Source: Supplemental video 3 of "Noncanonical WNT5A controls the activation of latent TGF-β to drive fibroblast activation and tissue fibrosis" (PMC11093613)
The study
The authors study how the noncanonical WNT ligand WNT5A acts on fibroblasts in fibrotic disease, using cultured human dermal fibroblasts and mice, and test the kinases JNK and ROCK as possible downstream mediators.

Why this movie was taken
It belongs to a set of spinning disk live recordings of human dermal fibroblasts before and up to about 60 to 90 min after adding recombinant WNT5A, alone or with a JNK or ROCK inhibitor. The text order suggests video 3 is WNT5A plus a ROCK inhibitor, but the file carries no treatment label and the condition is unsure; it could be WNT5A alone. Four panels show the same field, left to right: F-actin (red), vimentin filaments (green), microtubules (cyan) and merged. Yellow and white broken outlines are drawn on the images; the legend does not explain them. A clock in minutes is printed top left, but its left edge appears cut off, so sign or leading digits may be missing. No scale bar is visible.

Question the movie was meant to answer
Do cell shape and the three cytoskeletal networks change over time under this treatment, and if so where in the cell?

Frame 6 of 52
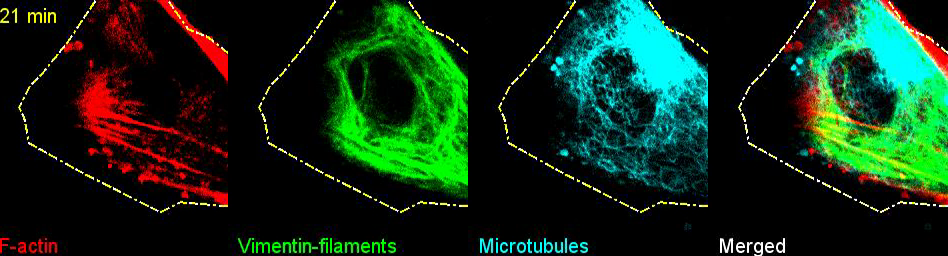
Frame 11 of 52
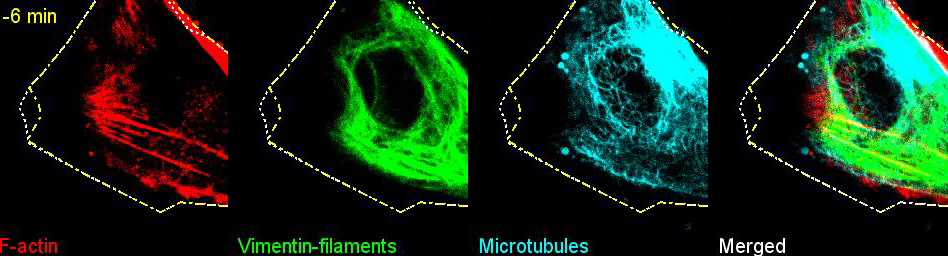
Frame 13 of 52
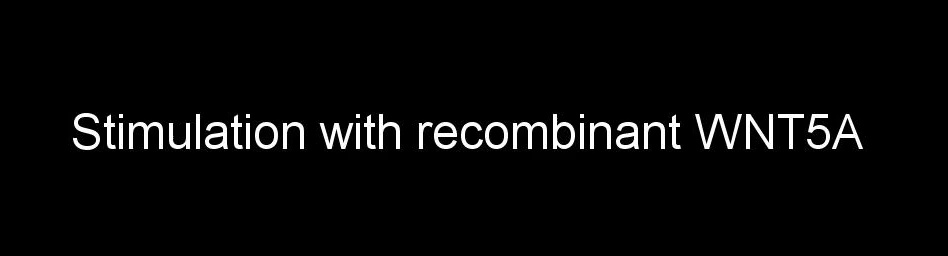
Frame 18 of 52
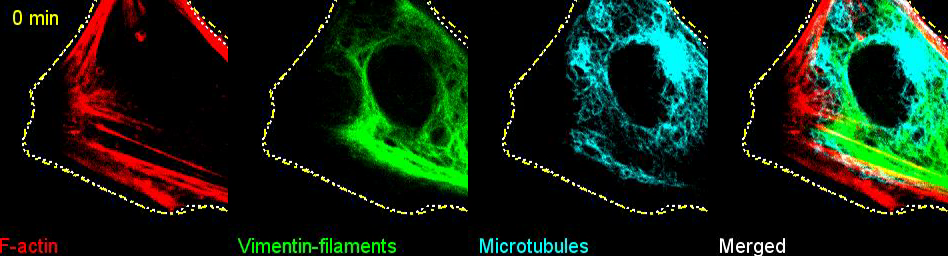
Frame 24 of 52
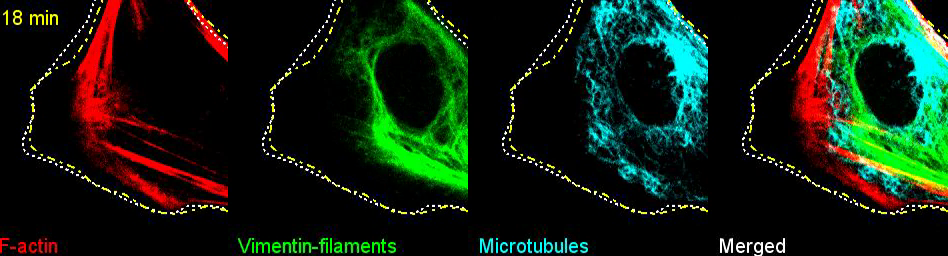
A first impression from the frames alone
The axis of retraction appears to be set before WNT5A is added. Seen: before addition, the tip already withdraws and the opposite margin already advances slightly. The densest microtubule array lies on the side of the nucleus facing the advancing margin. After 0 min the same side retracts strongly and the nucleus moves toward the array side. Inference: the ligand may have amplified an existing front-rear polarity, with the array (probably near the centrosome) ahead of the nucleus, without creating a new contractile pole. If general, baseline organelle position would predict where contraction occurs. The baseline is short and has repeated images, and the break makes continuity of the cell uncertain.

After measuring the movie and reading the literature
The cell was already moving before WNT5A arrived
In one fibroblast, the paper's main live example, the nucleus and fibre networks were already sliding away from the later contracting side before WNT5A was added, at about the speed they kept afterwards; whether that earlier motion decides where the cell contracts was not tested.

Three tests this idea needs could not be run: a vehicle movie, more WNT5A-alone cells, and a centrosome marker. What follows is one cell.

That cell is the paper's main example. By eye its 0 min image is the 'before' column of Figure 6A, so the file is WNT5A alone, and the figure omits the baseline.

In the baseline the cell is already moving. Five distinct images remain once repeats are removed. Across them vimentin, microtubules and F-actin shift 7-8 px right, while an off-cell speck stays within about 1 px. After ligand the nucleus goes on in broadly the same direction by about 40 px over 102 min. The first reader was right that the motion came first. The direction is not identical: it turns by 13-30 degrees.

Is it 'amplified'? Over 15 min vimentin moves 7.2 px before and a median 8.0 after; microtubules 7.4 and 8.1; F-actin 7.8 and 12.1. All 30 F-actin windows lie at or above baseline, which favours some amplification of actin flow. Yet with four baseline steps no channel differs significantly (p 0.40-0.54), and the left F-actin edge itself retracts no faster. The body shows no clear change. The traced area loss is much larger after ligand, but the trace is hand-drawn, lies outside visible signal and changes where fluorescence does not. What plainly changes is architecture: a left actin focus becomes a thick transverse band.

The array as compass is not supported: it is saturated, cropped and about 40 degrees off horizontal, and the nucleus catches up with it. The opposite margin hardly advances at baseline, 1.8 px.

The break limits everything. Vimentin matches at 0.90 against 0.51 and -0.07 mirrored, so the same cell is likely, but there is a 13 px jump and a different actin image. The other movies also jump there.

Those two other cells barely move before or after, in central or left-side boxes. Being probably inhibitor-pretreated, they neither replicate nor refute. Figure 3 and Supplementary Figures 13, 14 and 17 give no live vehicle control.

Nearest opened work shows prior polarity limiting responses in neutrophil-like cells. What is left as new is small: in this one fibroblast the direction and start of body movement cannot be credited to WNT5A. Cause, mechanism and any prediction of the contractile pole are untested.

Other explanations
1. WNT5A amplified an existing axis (first reader). For: F-actin window flow 30/30 at or above baseline, median 12.1 versus 7.8 px; much larger outline area loss. Against: F-actin per-step p 0.40; vimentin and microtubules barely change; left F-actin edge about 0.5 px/min before and 0.4 after; outline hand-drawn; no vehicle. About 30%, for F-actin only.
2. Stage drift or handling. Against within segments: static speck before; fixed lower-right corner of the traced outline after. For across the break: jumps in all 3 movies (13, 2-3 and 9 px). Under 5% for motion within segments.
3. Different cell after the break. For: F-actin NCC 0.42 and changed outline. Against: vimentin NCC 0.90 versus 0.51 and -0.07 mirrored. About 3%.
4. Stress from light, transfection or dye started the retraction. For: it begins before ligand; bead-like spots at the edge. Against: same probes, no motion in 2 of 2 other cells, but those are probably inhibitor-treated. Compatible with the best explanation; about 20%.

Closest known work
Nearest opened: PMC8595366 (passages). Same: prior front-rear state, through RhoA/ROCK/myosin II, limits how a cell responds to new receptor input. Differs: neutrophil-like cells, optogenetic input at the rear, hundreds of cells. Left as new: only that the WNT5A example fibroblast moved before ligand.
PMC11093613 (opened): same cell and movie; contraction credited to WNT5A; baseline motion not described in what was read.
PMC5863766 (opened): repellent starts migration by rear retraction with myosin II bias; Dictyostelium, initially unpolarised.
PMC6373915 (opened): nucleus-Golgi vector as polarity metric in fibroblasts; topography, no WNT5A.
PMC7463699 (abstract only): spontaneous polarity in spreading fibroblasts, nucleus at the rear.
WRAMP work in melanoma is recalled, not tested; three searches did not return the primary papers.

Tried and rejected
Stage drift: rejected for baseline with the static speck. Different cell: unlikely by NCC with mirrored controls. Drawn outline as primary evidence: rejected. F-actin tracking across the break: failed, search limit hit. Following-box F-actin total (about 81 px) exceeds edge displacement (about 40 px), so read as internal flow. My first statement that the nucleus region slows after WNT5A: withdrawn, because fixed-box 15-min windows show 23/30 (vimentin) and 20/30 (microtubules) at or above baseline. A firm F-actin speed-up: not claimed, per-step p 0.40. Centrosome position: not testable, array saturated and cropped.

